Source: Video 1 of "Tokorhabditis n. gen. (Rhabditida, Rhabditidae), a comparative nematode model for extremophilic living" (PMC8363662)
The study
The authors describe a new genus and species of nematode, Tokorhabditis tufae (strain PS8402), isolated from soil at alkaline, hypersaline, arsenic-rich Mono Lake, California, and grown on agar plates with E. coli OP50. They document its anatomy, its three sexes (males, females, self-fertilizing hermaphrodites), reproduction and relationships.

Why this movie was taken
It appears to be the file cited as Supplementary Data 1, supporting the description of how females and hermaphrodites reproduce. It is a single-panel, unstained, transmitted-light close-up, probably of the mid-body of an adult hermaphrodite or female (these look alike). In this species the vulva is at mid-body, with one gonad arm extending forward and one backward. There is no fluorescent marker and the grey-brown tone is not a label. The caption gives no details: the animal's sex and age, and whether the frames are a time series, a move through focus or both, are not stated. No clock or scale bar is visible in the frames supplied.

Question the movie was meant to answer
What does the reproductive tract contain, and at what stages of development are the contents?

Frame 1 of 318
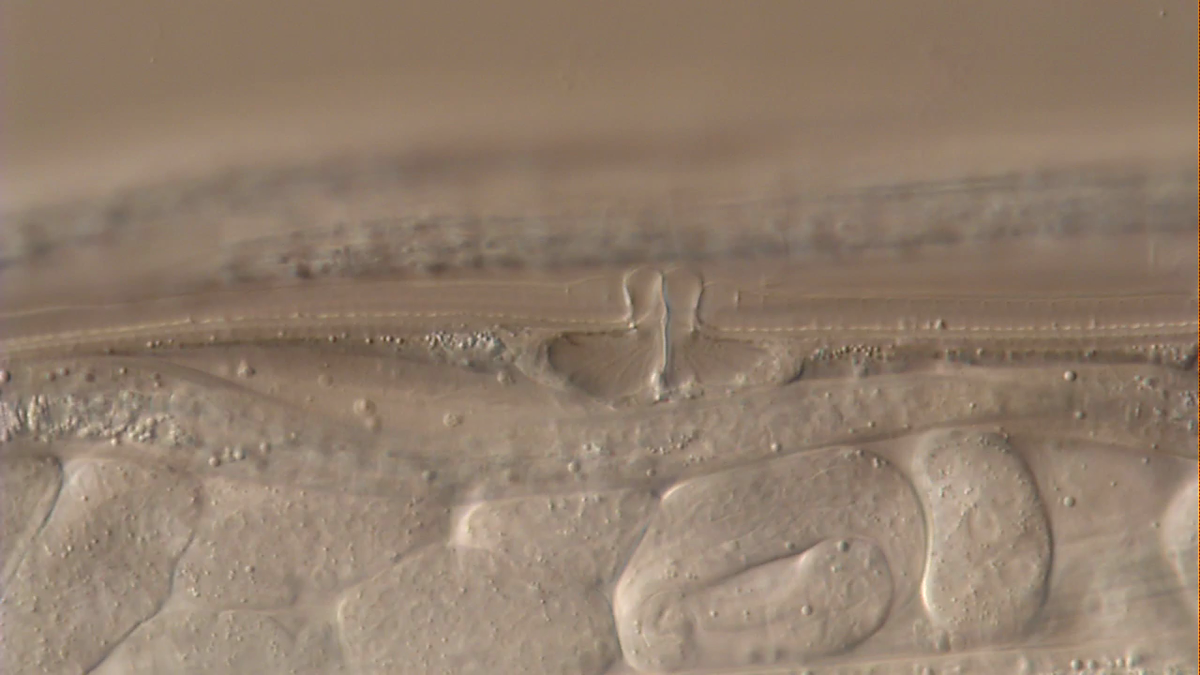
The system is the mid-body of an adult *Tokorhabditis* that is carrying developing offspring inside its uterus. The vulva opens through the ventral cuticle as a narrow, cuticle-lined slit between two protruding lips, and faint lines fan out in the tissue on either side, probably vulval muscle or epithelial cells. In rhabditid nematodes, oocytes mature in each gonad arm, are fertilized at the spermatheca and pass into the uterus, and muscles open the vulva to release eggs or young. A granule-bearing band of tissue, probably intestine, separates the vulva from the embryos in this plane.

The uterus is crowded, and its contents are at different stages. One large embryo has already folded back on itself, so morphogenesis is under way. Its smaller, bean-shaped neighbour has no body form yet; one or two smooth, rounded areas that exclude granules are probably nuclei, which suggests an early embryo. The other rounded or polygonal bodies are probably embryos too. They flatten against one another, so their envelopes must be pliable. Embryos advancing this far before release fit egg retention, possibly live birth, but no hatched larva or birth is visible. The question now is how wide the range of stages is. Later changes could reflect focus rather than development.

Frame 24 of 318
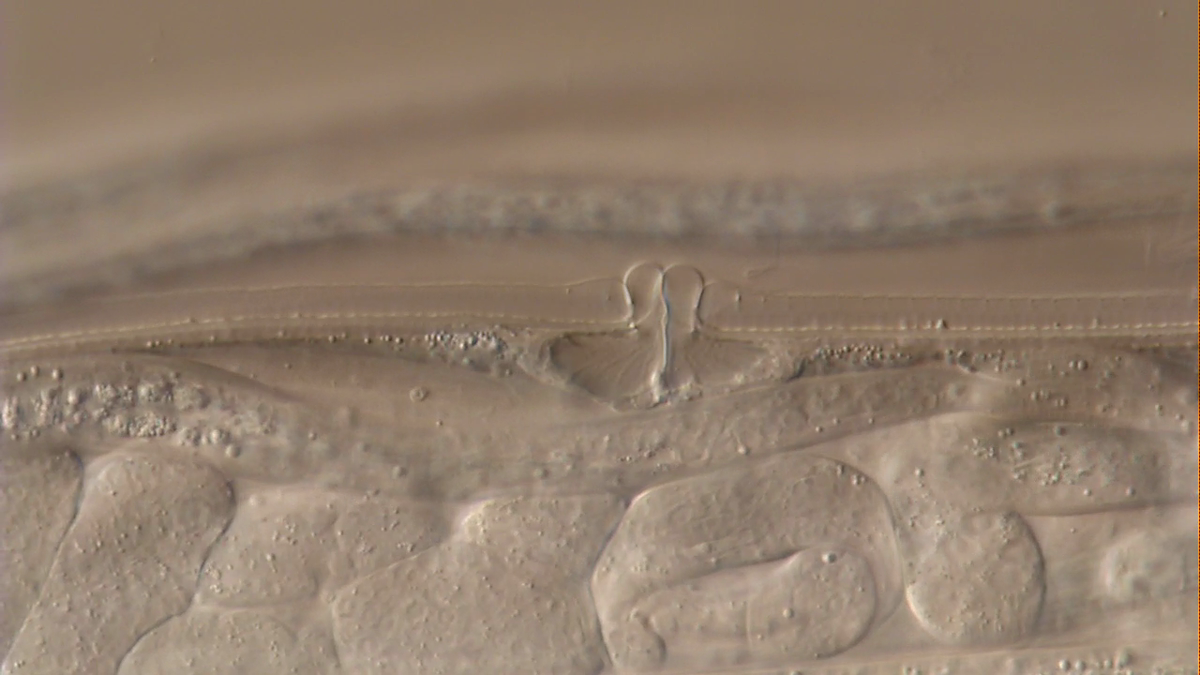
A smooth, blunt-ended body pushes in between the mother's ventral body wall and the granular band, moving toward the vulva and then angling deeper, where its tip blurs. It is probably a hatched juvenile moving under its own power. That would extend the range of stages from early embryo to larva and strengthen the case for live birth, but no pharynx or other larval organ is resolved. A loop of the mother's gut or gonad pushed by body movement is the main alternative. The vulva stays sharp and in place, so a simple change of focus is unlikely.

Beneath the tip, a granule-rich body is driven inward and bulges toward the uterus; it could be displaced maternal intestine or another part of the juvenile. The bean-shaped embryo is pressed down and partly overlapped, while the folded embryo shifts away and changes outline. Both yield as pliable bodies, so these shape changes are probably passive rather than development. The vulval slit stays closed, with nothing released.

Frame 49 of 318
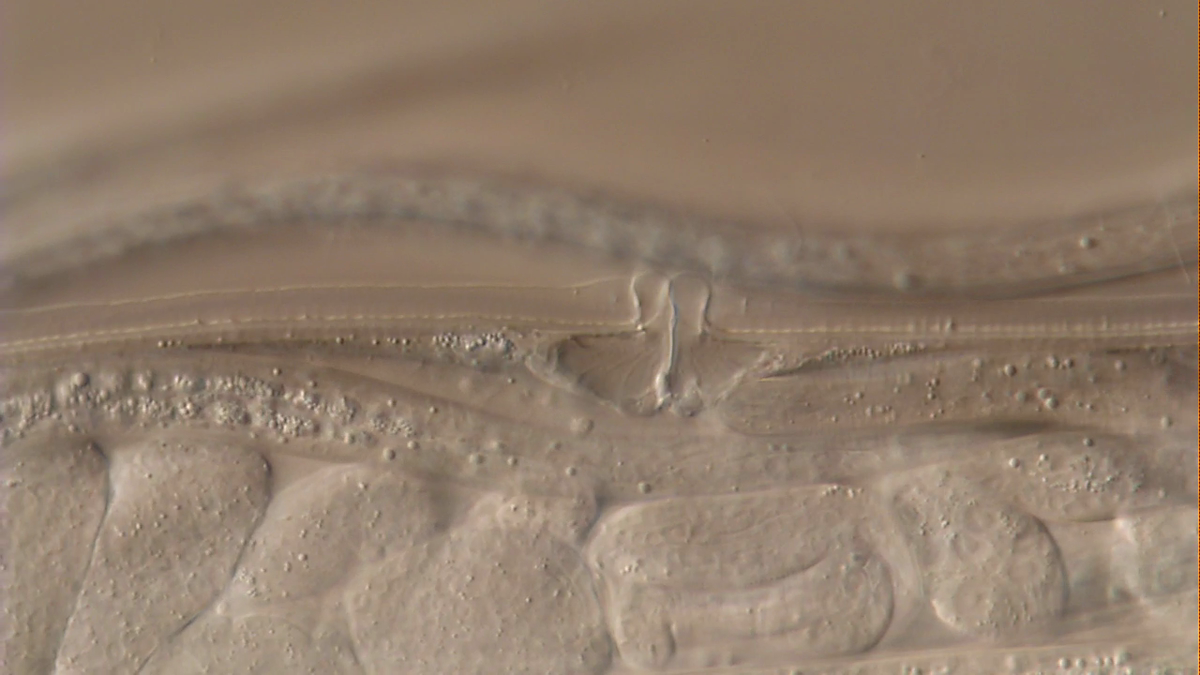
A juvenile inside the mother probably thrusts its head at the vulva, which stays closed. After a blurred pause, a round-ended, droplet-bearing body jumps along the ventral wall within one frame step, by about two of its own widths; its tip then eases on to the inner end of the vulva and stalls there. Fine, short parallel lines run back from the tip along its axis, as the walls of a nematode's mouth tube would, so a hatched juvenile now fits better than a loop of maternal gut or gonad. A single step could also hide a short recording gap.

On the other side, granular tissue, probably intestine, and the embryos beneath it advance steadily toward the vulva. These opposed movements rule out simple drift of the whole animal.

The folded embryo flattens and its neighbour becomes more upright. Both keep their basic form, so they are probably being squeezed rather than developing. Outside, a worm's body, probably another animal, bends onto the vulval lips, which tilt, probably from this contact rather than vulval muscle opening. Nothing emerges, so live birth remains unshown.

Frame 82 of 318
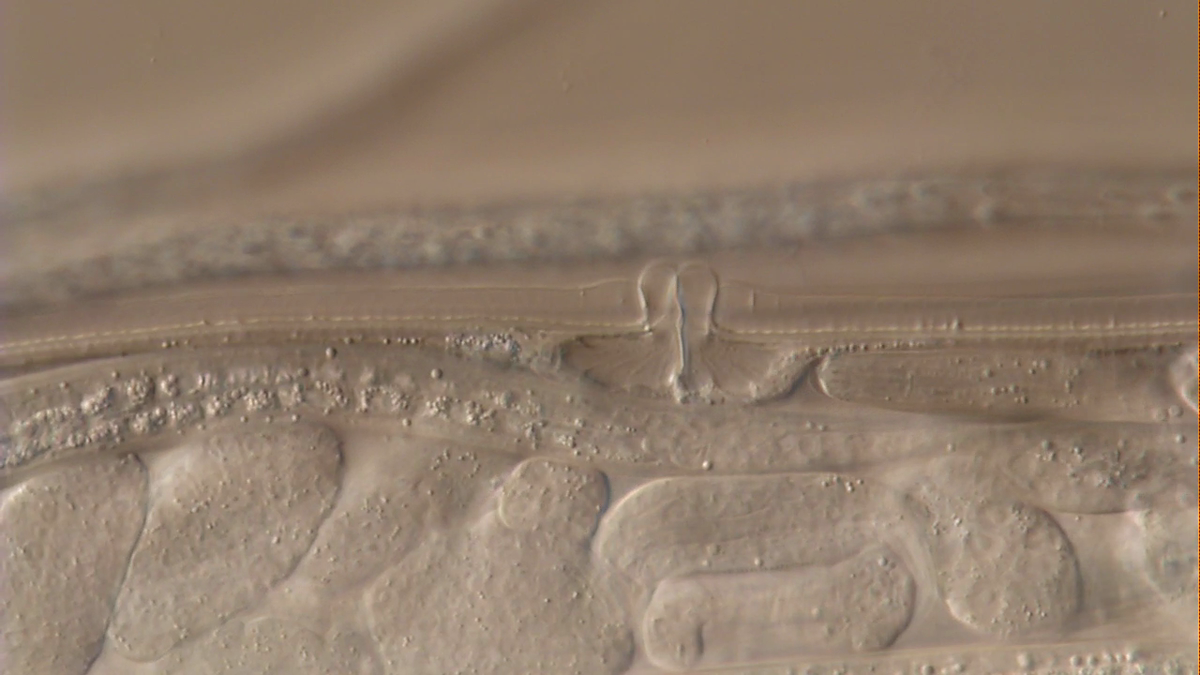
The mother's internal organs are now being carried one way past the vulva: the granular tissue, probably intestine, slides beneath it first, and the round-ended body then backs away from its inner end. The droplet clusters stay grouped as they advance, so the tissue moves as a whole. The round-ended body keeps its smooth tip with the fine axial lines as it withdraws, which fits a juvenile backing off from a closed exit; the maternal tissue moving the same way could also have carried it.

The embryos on the granular side shift toward vulval level, the farther ones most, and squeeze the neighbour ahead of them, while the folded embryo moves less. Its two limbs become more distinct, confirming its elongated form; rotation, focus or its own movement could explain this, but not necessarily growth. Next to it, a small rounded body becomes clear, perhaps a lobe of an embryo.

Outside, the other worm straightens off the vulva and the lips stand upright again, supporting passive tilting by contact. The slit stays closed and nothing is released.

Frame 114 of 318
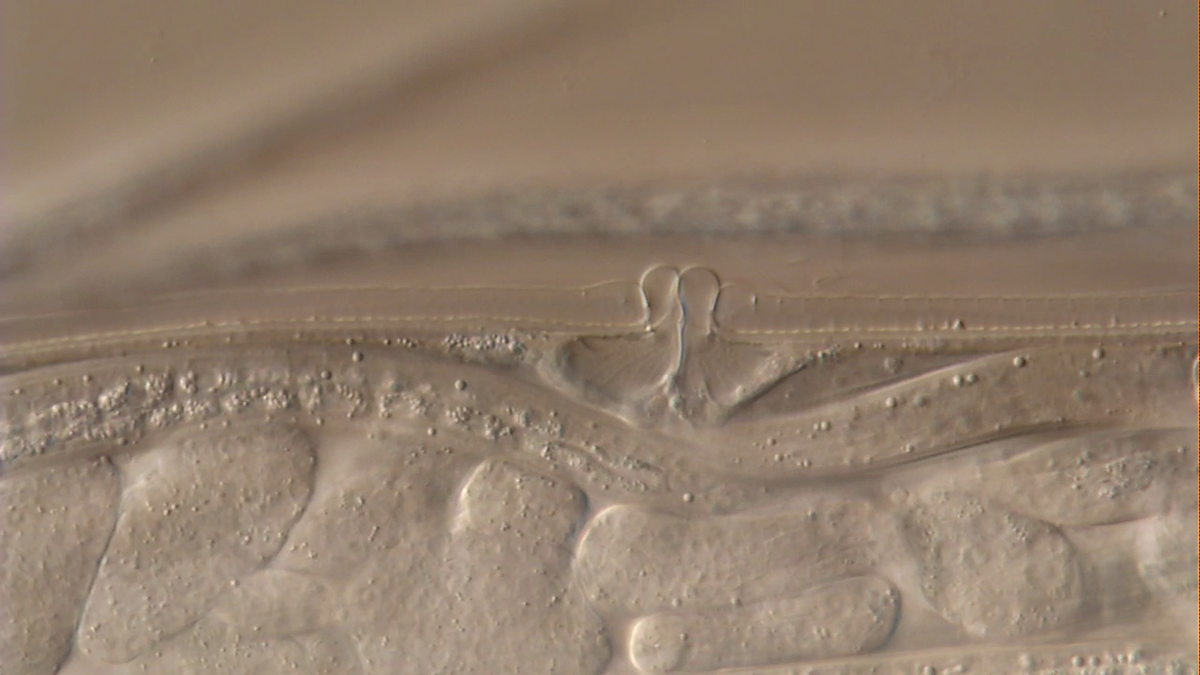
The juvenile that had backed away now lunges at the vulva again and slips under it. Its round end first hangs back, then its tip presses into and crumples the tissue beside the vulva, passes beneath the slit, and a long, smooth flank with loose droplets follows. A blunt tip with a long, even-sided body behind it fits a juvenile crawling inside its mother; a tethered loop of gut or gonad would have to stretch or slide this far.

The tissue flanking the vulval slit changes from a shallow basin to a deep wedge drawn inward as the tip arrives. The passing body probably pulls or pushes this lining, though contraction of vulval muscle could contribute. The lips stay closed and nothing is released.

The granular tissue bends deeper and presses on the folded embryo, which shifts inward while keeping both limbs. The embryos across the vulva, which had been advancing, reverse and drift away from it, so the brood is being pushed back and forth rather than steadily toward the exit. The embryos show no clear developmental progress.

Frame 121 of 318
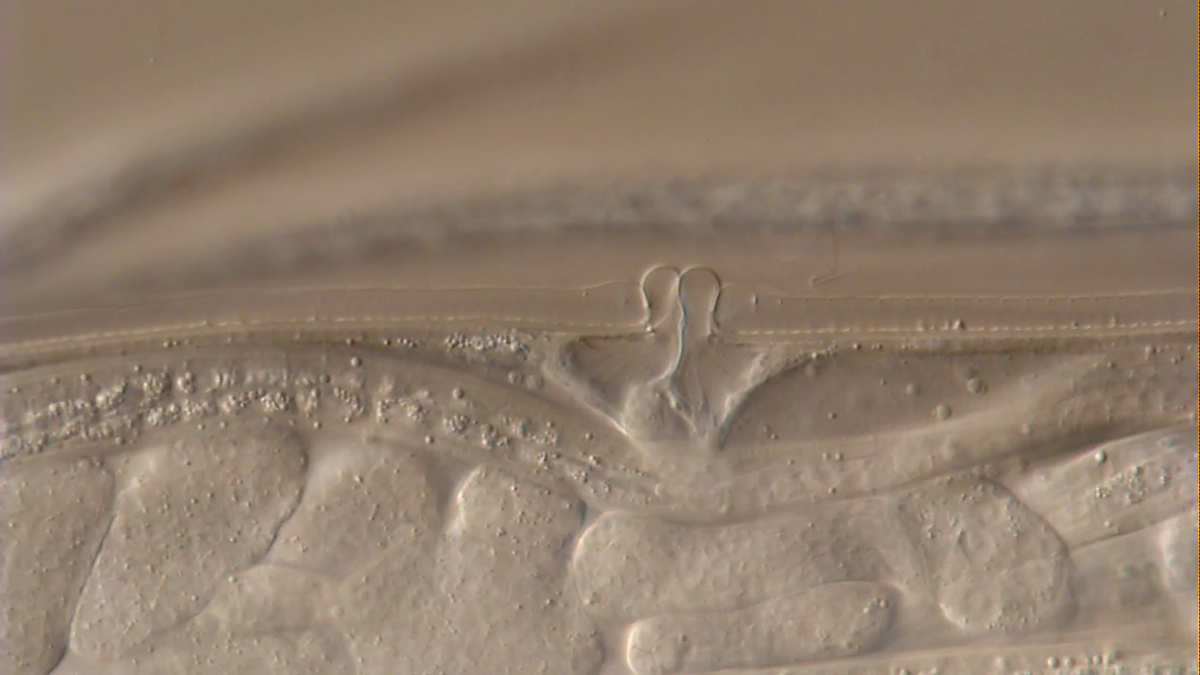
The juvenile's head is probably entering the birth canal. A rounded lobe appears inside the wedge, first on the side of the slit opposite the one the juvenile came from, and swells upward between the walls, as a head would if it had passed beneath the slit and then turned outward. The wedge narrows and deepens around it and its sides steepen, so its flanks are probably the stretched vaginal wall; in sister species this is thick and folded, with a sphincter where it meets the uterus (PMC9400524). A swelling of the lining itself is the alternative. The lips stay closed.

Behind, the smooth-flanked body sinks away from the body wall, and a droplet-containing space, probably body cavity, widens above it. Its flank blurs while the vulva stays sharp, so the trunk has probably moved to another depth as the head turned.

As that body moves, the early embryo's outline becomes clearer. It shows several smooth, rounded areas, probably nuclei, which would make it multicellular. This reflects a better view rather than visible division; the folded embryo is essentially unchanged.

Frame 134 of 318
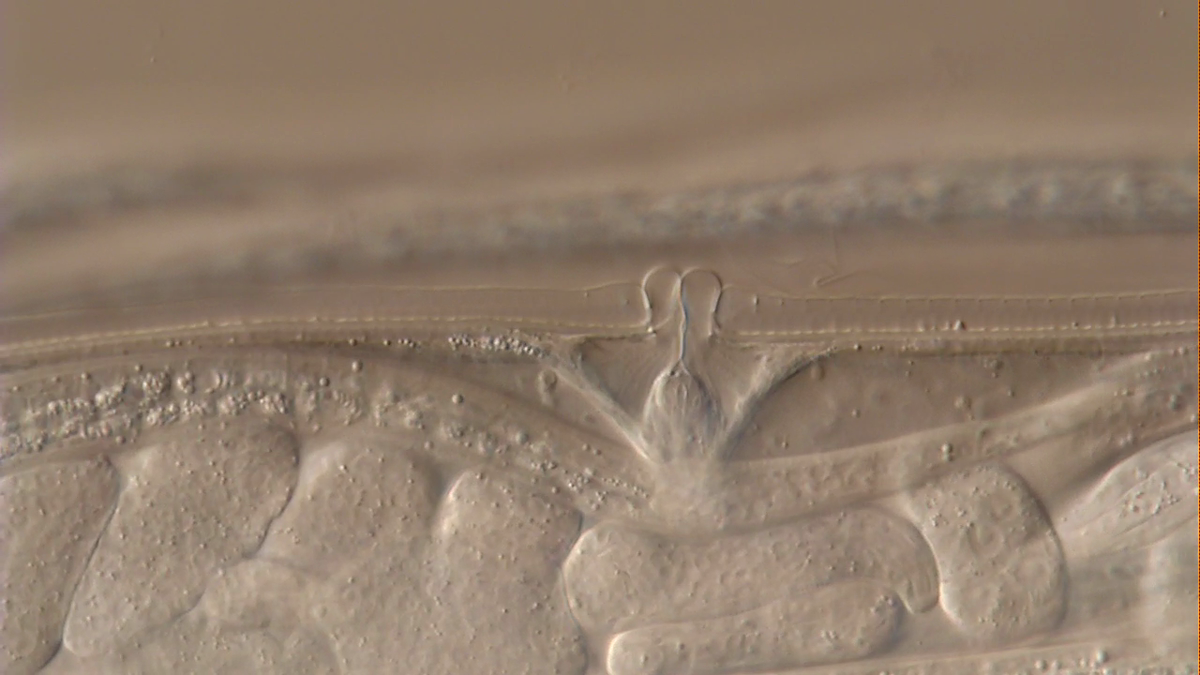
The juvenile's head now probably fills the inner part of the birth canal. The rounded lobe moves into line with the slit and becomes a smooth-tipped bulb, and just behind its tip lie short paired lines like the mouth-tube lines seen on the round-ended body earlier. The inner end of the slit parts around the tip as an inverted V, so the bulb is pushing the walls open, although folded lining could look similar. Fibrous straps run from the bulb's base to the body wall on both sides; in other rhabditids, vulval muscles lie in such positions. The outer lips stay shut.

The folded embryo's larger limb now hooks around the blunt end of the other, showing a curved, elongated body. Its neighbour, still without body form, narrows and dents against this curve while its smooth, probably nuclear areas persist. Both changes fit repacking or refocusing better than development.

Beyond them, a tapered body draws back and its rounded outline sharpens. Its granular core resembles the granule-rich tissue that the juvenile had pushed inward, so it is probably maternal gut, though another offspring is possible.

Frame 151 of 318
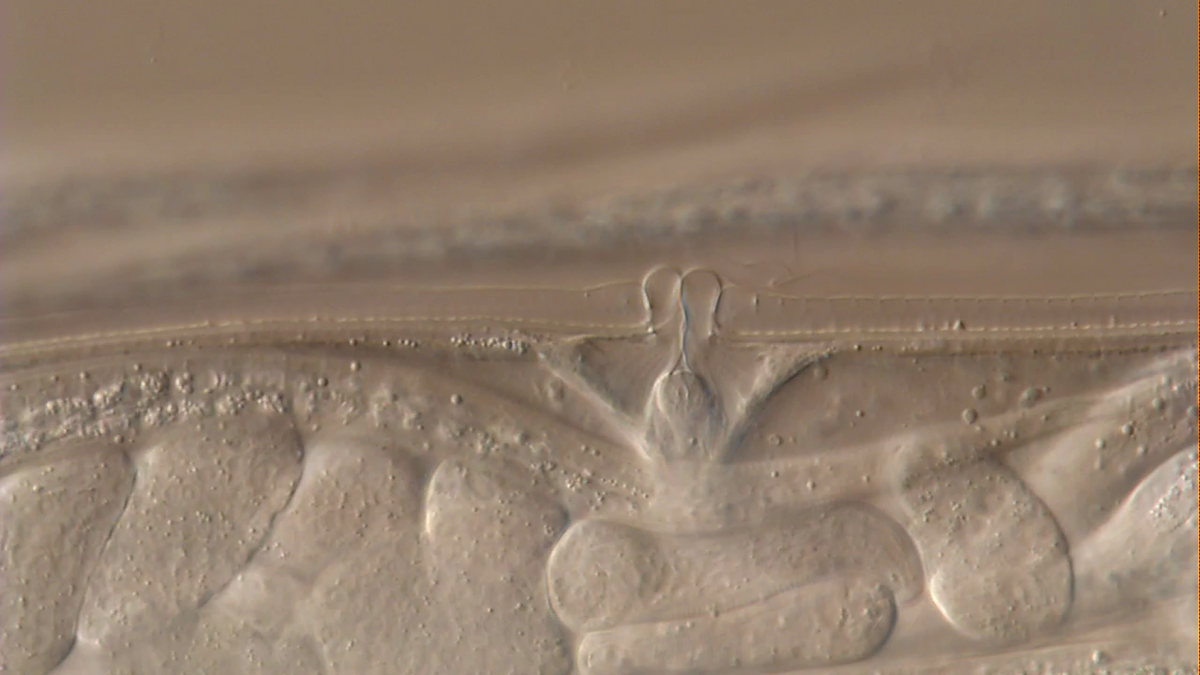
The juvenile's head waits in the birth canal: its tip holds the same depth through the whole interval and the outer lips barely move. The exit is therefore blocked or unsolicited for now, whether by a closed vulva or a resting juvenile. The embryos across the vulva continue to drift away from it.

The folded embryo shifts away from its bean-shaped neighbour, opening a small gap, and the neighbour's deeper end fills out into a free, rounded tip. The tapered body with the granular core keeps drawing back, which may be what gives the neighbour room.

A circular outline appears inside the blunt end of the folded embryo's larger limb. It could be another turn of the body seen nearly end-on, but internal tissue or a slightly different optical plane could look the same. The neighbour's smooth, probably nuclear areas fade as its surface granules sharpen, so focus or a slight roll explains this better than division or nuclear breakdown.

Beside the vulva, more separate droplets come into view and drift a little without the body wall moving, supporting a fluid-filled body cavity there. No embryo clearly advances in stage, and nothing is released.

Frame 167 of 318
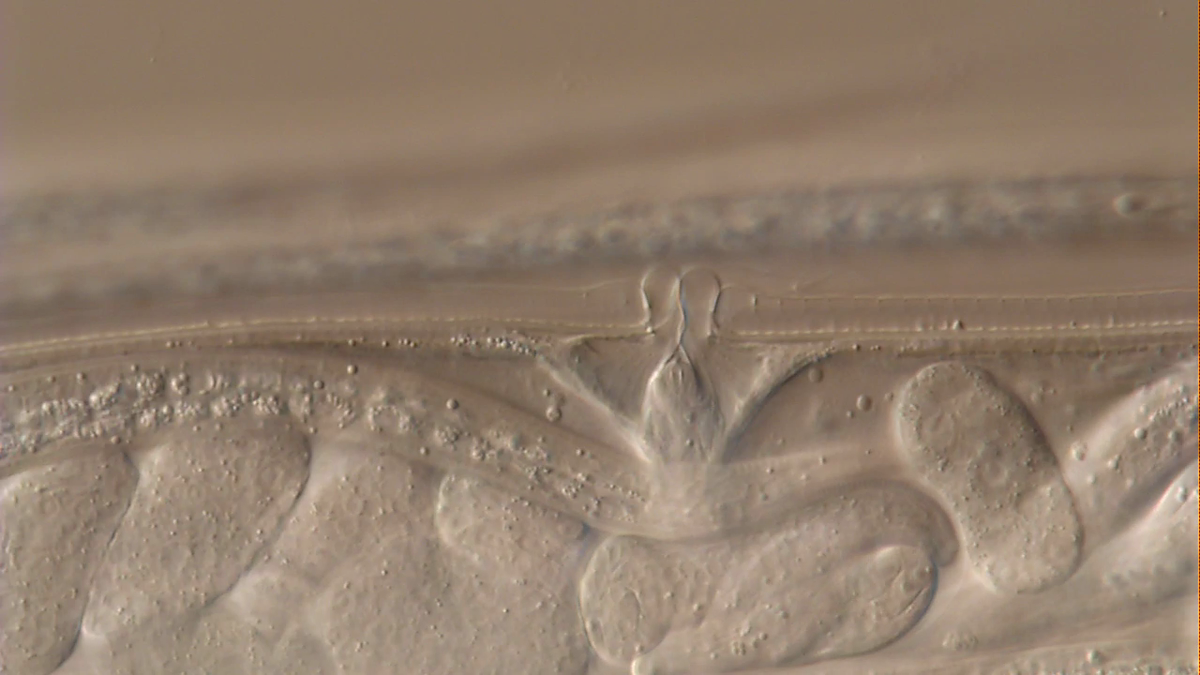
The early embryo is pushed outward toward the ventral body wall as the packed organs keep rearranging. Its outer end slides past the tissue strand that had overlapped it and into the droplet-containing space, while nearby droplets shift aside. I called that space body cavity, but it could instead be uterine lumen, or body cavity indented by a thin uterine wall. The embryo keeps its bean shape, so it is probably carried passively. Several smooth, rounded areas reappear, at least one with a small central body like a nucleolus, supporting a multicellular embryo and arguing against nuclear breakdown.

The folded embryo changes more in form, especially later in the interval. One limb thickens and its tip lifts, fine lines appear inside that end, and the circular profile at the opposite bend becomes an oval. Rolling or its own muscle activity could do this, as could refocusing; the lines may be forming internal organs, but no pharynx is clear.

In the last few frames the probable juvenile head starts forward, tapering and parting more of the slit, just as the nearest embryo across the vulva begins moving toward it. A shared push on the uterine contents or the juvenile's own effort could start this. Nothing is released yet.

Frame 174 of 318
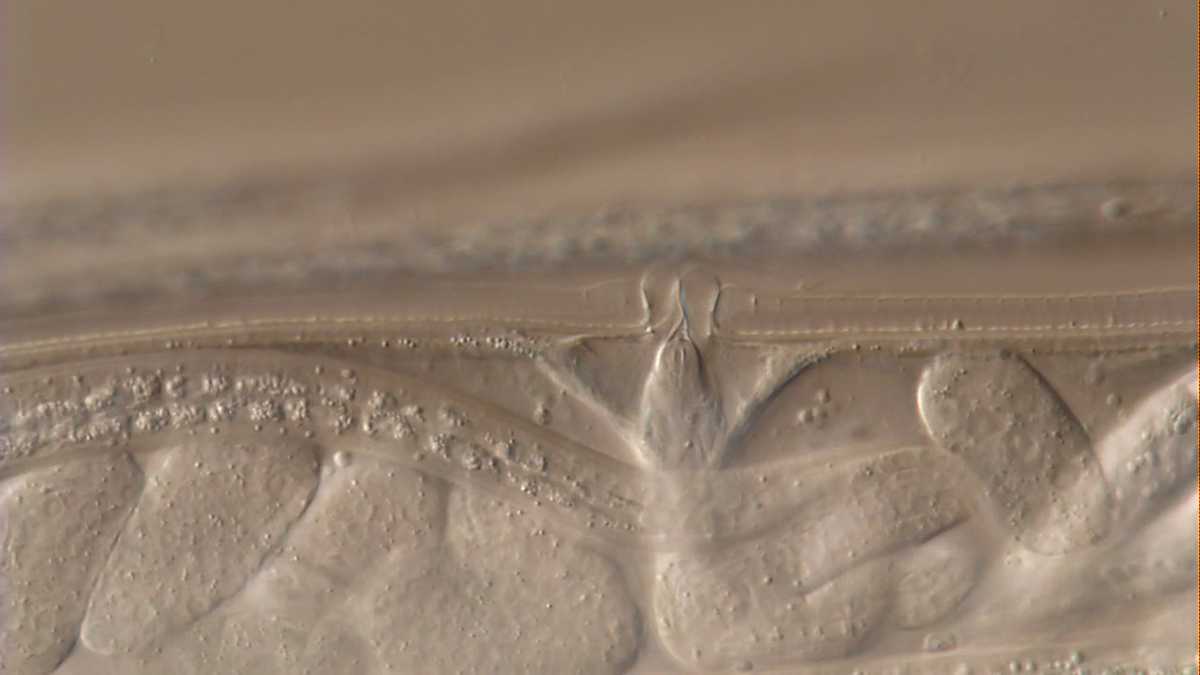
The juvenile's head moves outward through the birth canal while the brood surges behind it. The tip, with its paired lines, wedges the slit open further, and the nearest embryo across the vulva advances quickly toward the exit, so rising pressure in the uterus or a contraction may be helping. The outer lips are still shut.

The folded embryo changes shape in the same frames. At first it only shifts along the uterus, its outer limb hooked around the smaller tip. Then the hook blurs and is lost, and within the last couple of frames that limb looks straighter, reaches under or beside the early embryo, and is separated from the other limb by a sharp cleft. The vulva and cuticle stay sharp, so simple refocusing is unlikely. It may be using its own body-wall muscles, which in *C. elegans* embryos begin to work during elongation, but the advancing neighbours could also roll it.

The early embryo is carried outward until its end meets the ventral body wall. Its nuclei and nucleolus-like spot persist, so it shows no division. Droplets gather beneath the vulval strap, while the small rounded body on the other side loses its outline.

